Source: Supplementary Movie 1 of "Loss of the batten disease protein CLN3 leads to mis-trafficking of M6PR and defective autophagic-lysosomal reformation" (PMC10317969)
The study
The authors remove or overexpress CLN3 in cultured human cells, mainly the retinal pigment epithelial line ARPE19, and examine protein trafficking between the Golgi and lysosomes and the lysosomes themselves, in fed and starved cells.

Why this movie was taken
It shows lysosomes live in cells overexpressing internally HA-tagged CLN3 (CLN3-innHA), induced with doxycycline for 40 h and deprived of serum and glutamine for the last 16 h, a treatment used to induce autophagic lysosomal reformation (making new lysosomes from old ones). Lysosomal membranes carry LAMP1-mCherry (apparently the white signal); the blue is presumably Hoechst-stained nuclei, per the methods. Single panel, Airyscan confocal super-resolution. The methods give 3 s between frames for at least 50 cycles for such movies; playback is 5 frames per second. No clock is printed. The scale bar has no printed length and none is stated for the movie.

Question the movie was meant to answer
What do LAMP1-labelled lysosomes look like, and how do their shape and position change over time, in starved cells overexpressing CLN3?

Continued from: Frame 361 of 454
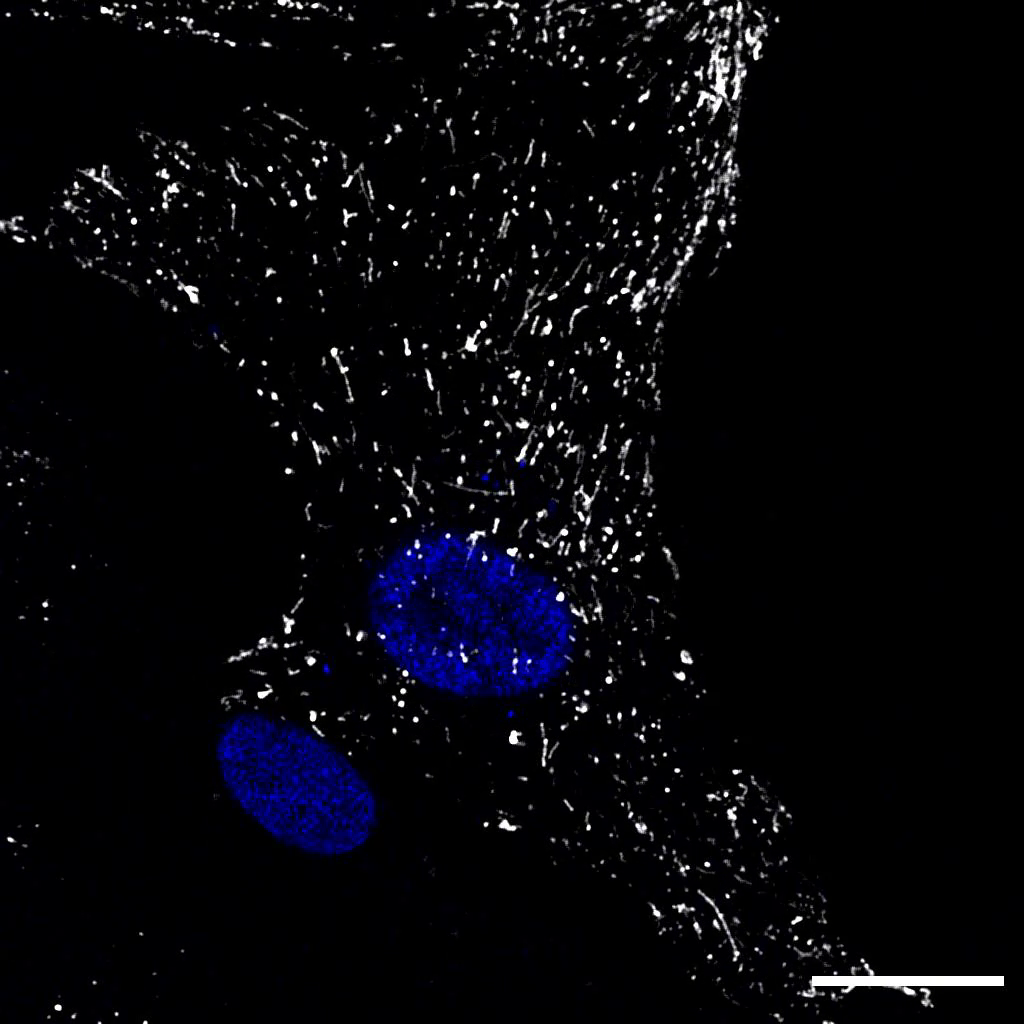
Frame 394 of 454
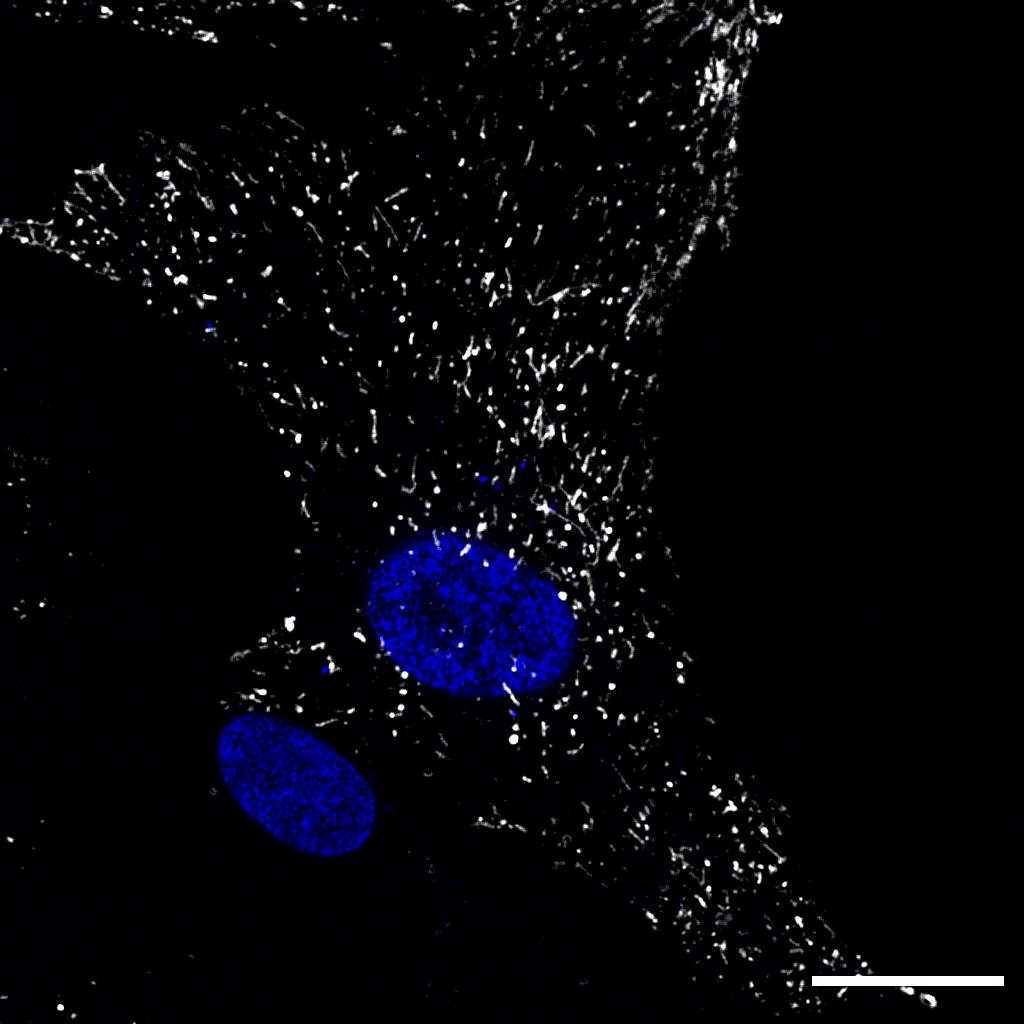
The taut tubule above the main nucleus slides away from its place, while another crosswise tubule forms farther up the arm, so tubulation shifts between sites as the lysosome population stays dispersed. The first holds its line early. From then on it tilts and lies a little nearer the nucleus's outer shoulder in each successive image, passing a bright lysosome there, until by the end only an oblique thread beyond that lysosome remains. Motors probably pulled the whole tubule lengthwise along a microtubule curving round the nucleus. The stepwise advance makes it likely that this thread is the same tubule, although its parts cannot be told from those of lysosomes it meets in the crowded shoulder.

Nearer the outer margin, an oblique thread becomes a forked, zigzag tubule that largely persists, as if motors pulled one lysosome along crossing microtubules, though overlap remains possible. The compact mid-arm body can no longer be recognised, so any clustering or fusion there did not yield a lasting structure.

The margin bundle fades gradually as the main nucleus stays bright, suggesting further focus drift rather than lysosome loss. The round lysosome below the nucleus still barely moves.

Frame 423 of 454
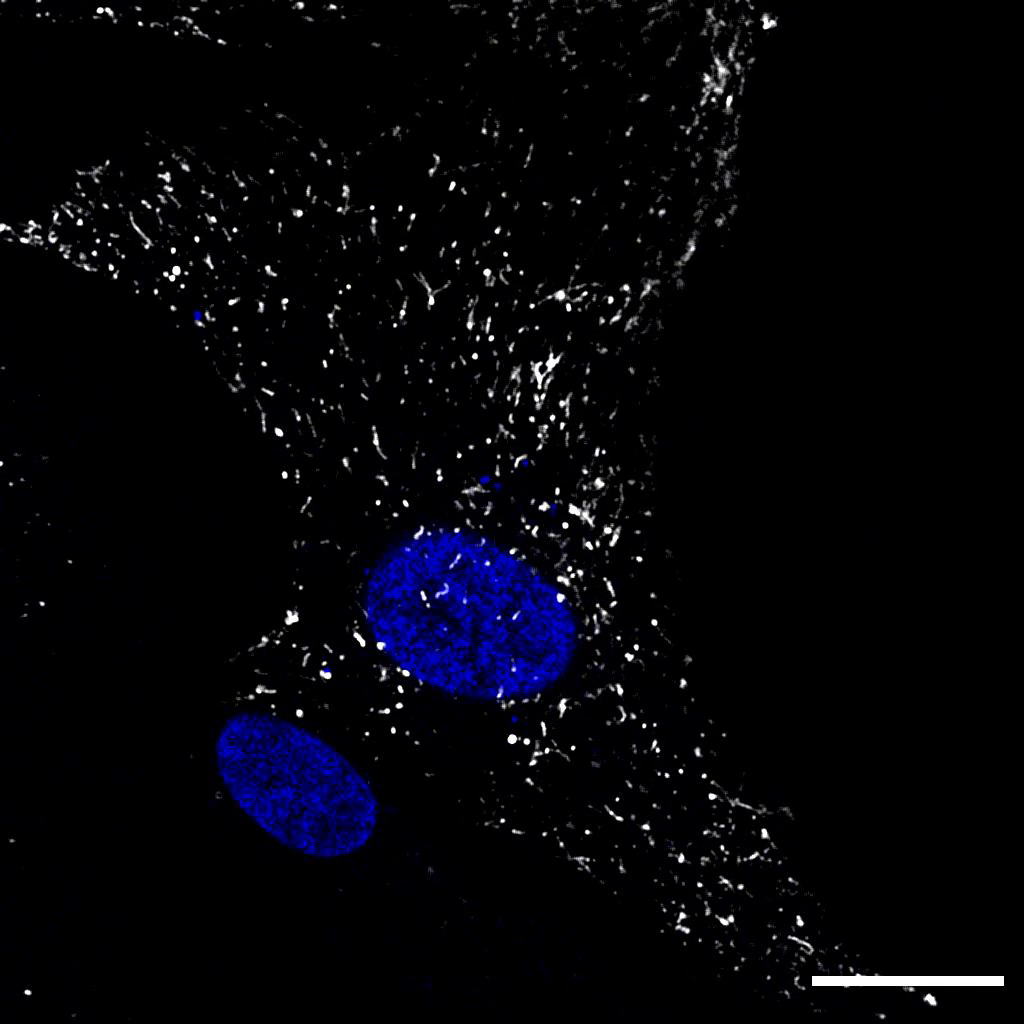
Lysosomes are now gathering locally into a compact branched structure, while the population as a whole stays dispersed. On the outer side of the arm above the main nucleus, a group of tubules first lines up as a long forked thread, shortens into a V, and from mid-interval becomes a dense, bright tangle that persists. Motors pulling membrane toward a shared microtubule crossing, with or without fusion, could do this; simple crowding would look similar.

Over the nucleus, a short rod appears progressively farther in from the upper edge during the first half, probably one lysosome transported across the nuclear surface. It then stays near the centre, where a second short piece appears beside it; the pair briefly forms a bracket and ends as separate fragments. Fission is possible, but a second lysosome arriving would look alike.

The curved shoulder thread is lost early, whereas the zigzag tubule near the margin roughly persists. The margin bundle fades further, probably through focus drift, and the round lysosome below the nucleus stays put.

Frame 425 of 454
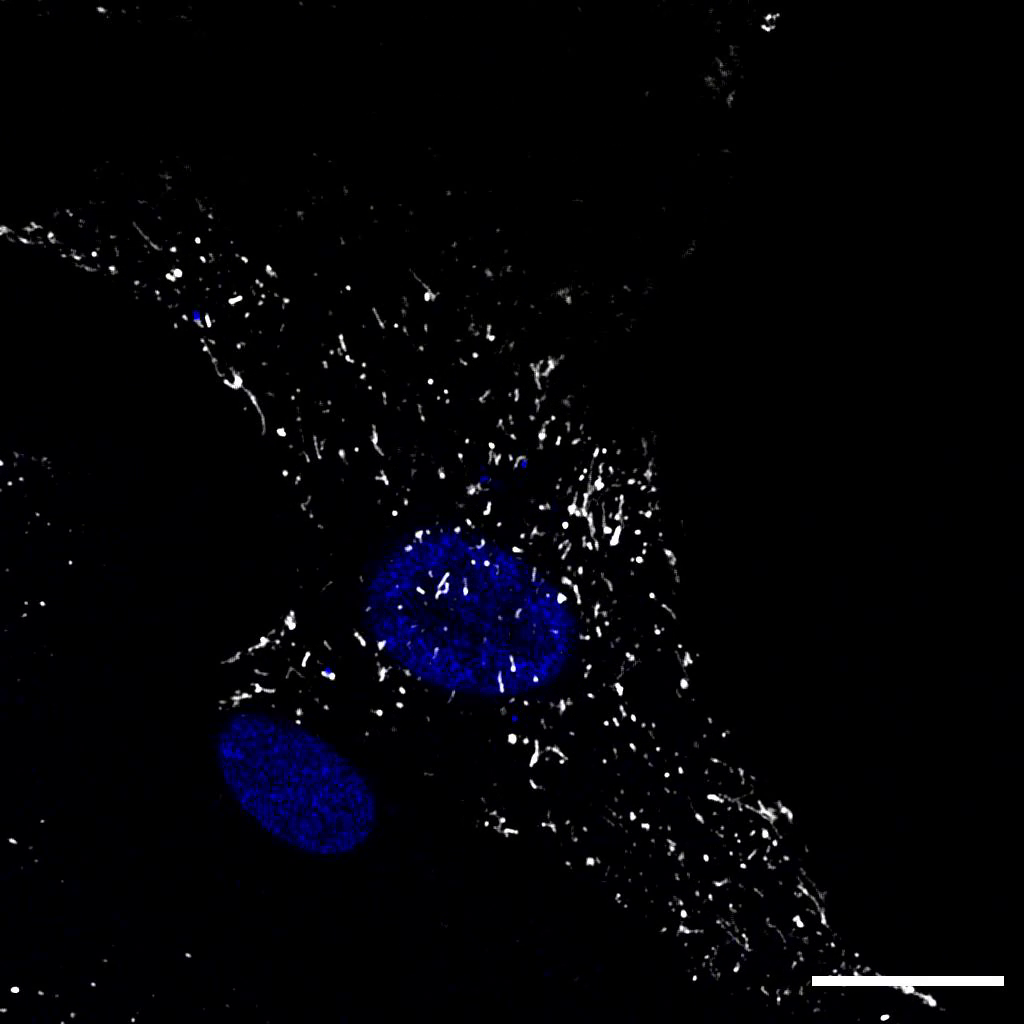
The lysosomes have probably not relocated. The focus has jumped again, because from one image to the next LAMP1 vanishes from the far upper arm and outer margin while both nuclei stay in place and dim. Motors could not clear so many lysosomes in that time, and the margin bundle's preceding fade fits drift in the same direction. As in the earlier episode, the focus probably changed during this one scan, so the emptied arm and the dimmed nuclei may show different levels.

Lysosomes that were out of focus now come into view: a dense group of mostly lengthwise tubules at the main nucleus's outer shoulder, probably along parallel microtubules, and a long tubule with a bright, curved body on the concave margin. Both may have existed already, so they are not evidence of sudden tubulation.

Short rods over the nucleus sharpen near their earlier positions, so they lie close against it, above or below. The tangle above it remains as a fainter branched outline, so its dimming does not show that it came apart. The round lysosome below the nucleus stays put.

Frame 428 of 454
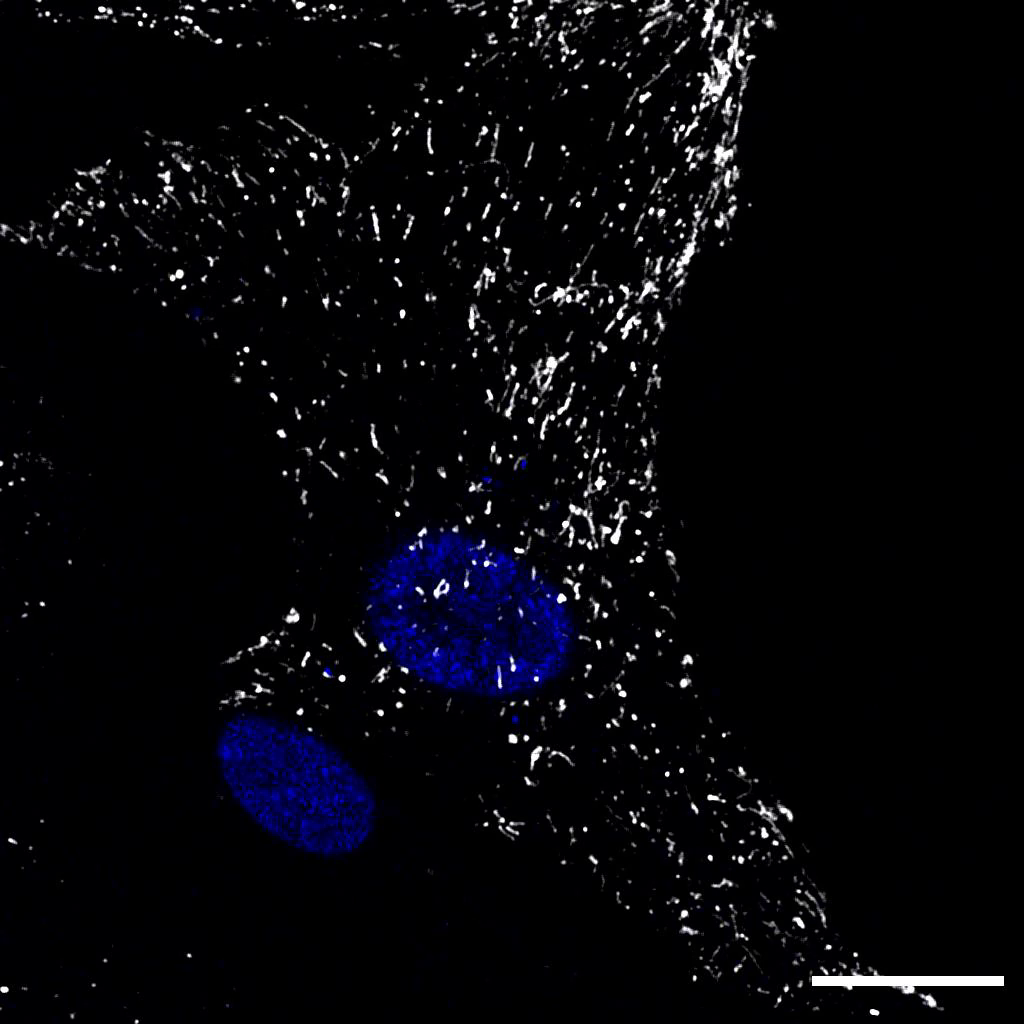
The lysosomes of the upper arm have reappeared rather than returned. In the very next image the arm refills with LAMP1 puncta and short, mostly lengthwise tubules, and the outer margin bundle is dense again, which is far too fast for motors, so the focus has returned to the arm's level. The population is still dispersed, with no perinuclear gathering late in the movie.

The branched tangle above the main nucleus is bright again in place, with rods alongside it, so it outlasted the focus jump and is a fairly durable assembly, whether fused or merely crowded. Near the margin bundle, a crosswise chain of curved tubules and puncta may include the earlier zigzag tubule, but the gap prevents a firm match.

On the concave margin, the long tubule and its curved body vanish as the arm returns, so they probably left the focal plane and were not cut. Several thick rods at the nucleus's outer shoulder, the paired pieces over the nucleus and the round lysosome below closely match the previous view, as does most LAMP1 in the lower arm. That part of the previous scan was therefore already at nearly this level, and these lysosomes moved little in one image interval.

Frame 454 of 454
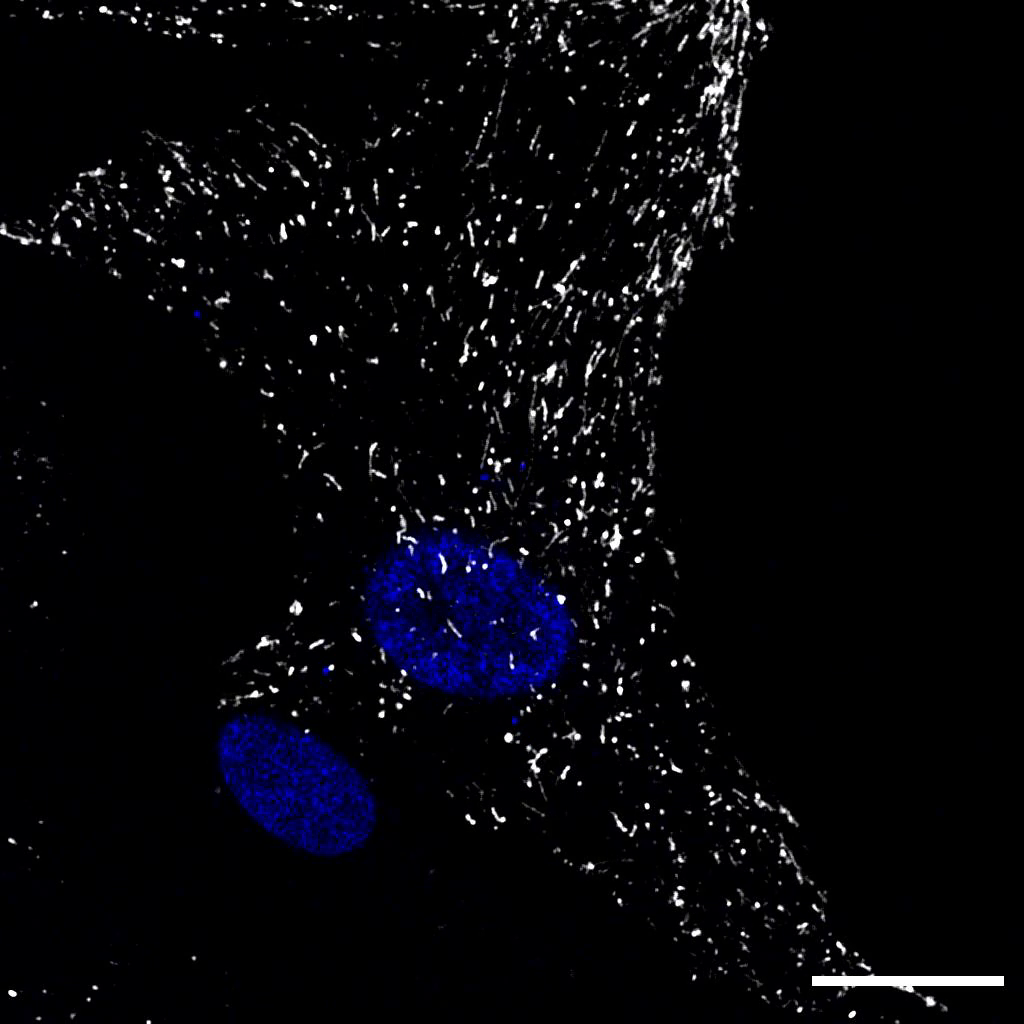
The lysosomes go on remodelling to the end without gathering around the nucleus. On the concave side, a short thread appears early and then lies stepwise closer to the main nucleus, reaching its edge by mid-interval and ending there as a small branched structure. This is probably one lysosome carried inward, perhaps by dynein, though its identity between views is not certain.

The tangle above the nucleus stretches lengthwise, then gives way to smaller threads, so it was less durable than I suggested. The crosswise chain near the margin also loosens, and oblique threads replace it. Motors pulling along the arm's microtubules, with or without scission, could do both. Far up the arm, a long, thin, beaded thread appears late, showing continued tubulation or lysosomes in file. The margin bundle and the round lysosome below the nucleus persist.

Overall, these starved cells hold dispersed, dynamic, tubulated lysosomes, and a few tubules seemed to leave their lysosome bodies and travel on. That fits reformation, but a single focal plane cannot prove scission, and a matched control would be needed to attribute the pattern to CLN3.

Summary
Lysosomes are degradative organelles. In autophagic lysosomal reformation, described in other cells, kinesin draws autolysosome membrane into tubules along microtubules, and scission releases proto-lysosomes that mature into lysosomes (PMC6697732). After 16 h of starvation, the main cell here already held hundreds of LAMP1-positive puncta and tubules. The file repeats each image two or three times: its 454 frames hold 190 different images, so at 3 s each the movie covers about 9.5 min. Throughout, threads lengthened, bent, formed apparent forks and broke up, while the population stayed dispersed. Twice a tubule appeared to leave its lysosome body and travel toward the nucleus (frames 32–41, about 0.7–1 min, and frames 200–207, about 4 min). A loop opened by frame 267 (5.6 min), and a crosswise tubule at frame 361 (7.5 min) slid to the nucleus's outer shoulder by frame 394 (8.2 min). A round lysosome below the main nucleus barely moved from start to end. The focus drifted slowly and was reset three times, at frames 137, 269 and 425 (2.9, 5.6 and 8.9 min); in the first and last, one scan caught the change midway, so the upper arm looked empty for a single image. The apparent tubule releases fit scission but do not prove it, and neither motors nor CLN3 were seen.

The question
Partly. In this cell the LAMP1-labelled lysosomes are mostly small puncta, rods and thin tubules, some ending in a bulb or forming apparent branches, without obvious swollen vacuoles. They spread through both arms and along the margins in frames 1, 267, 361 and 454, so overall distribution changes little. Shape and local position change continually: tubules detach and travel (frames 32–41, 200–207), form and break up (269–322), slide (361–394) and tangle (396–423), while a few lysosomes stay put. Frame 137 mixes two focal levels and says nothing about transport. Slow brightening and fading of the two margins is mostly focus drift. Growth, fusion, overlap and defocus often look alike. The paper's starved wild-type and CLN3-knockout movies show mainly round lysosomes: about 1–3% of objects are more than three times as long as wide, against about 17–23% here. But they are labelled with dextran in the lumen instead of LAMP1 on the membrane, and imaged less sharply, so with essentially one cell and no matched control the pattern cannot be attributed to CLN3.

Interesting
1. Lysosomes form a dense bundle along the upper arm's outer edge (frames 1, 361, 454), although starved lysosomes often gather near the nucleus. Kinesin recruitment through BORC–Arl8 could hold them there, or microtubules may simply be dense at that edge. The bundle is clear; its cause is a guess. Tests: image tubulin and deplete Arl8b, with and without CLN3 induction.

2. Tubules reuse the same lines, sometimes persist as forks, and occasionally seem to be released whole. Stable microtubules with slow, occasional scission could explain this, but overlap could mimic forks and touching lysosomes could mimic release. Confidence is moderate for tracks and for tubule travel, low for true branches and cuts. Tests: co-image tubulin in z-stacks, photoactivate LAMP1 in one limb to see whether it spreads, and perturb dynamin-2.

3. Small dots in the presumed Hoechst channel lie outside the nuclei, and some just above the main nucleus stay at nearly the same place from the first frame to the last, while lysosomes move past them. They could be cytoplasmic DNA, mycoplasma, trapped dye or debris. The dots are clear; their identity is unknown. Tests: anti-DNA staining, mycoplasma PCR and an unstained control.

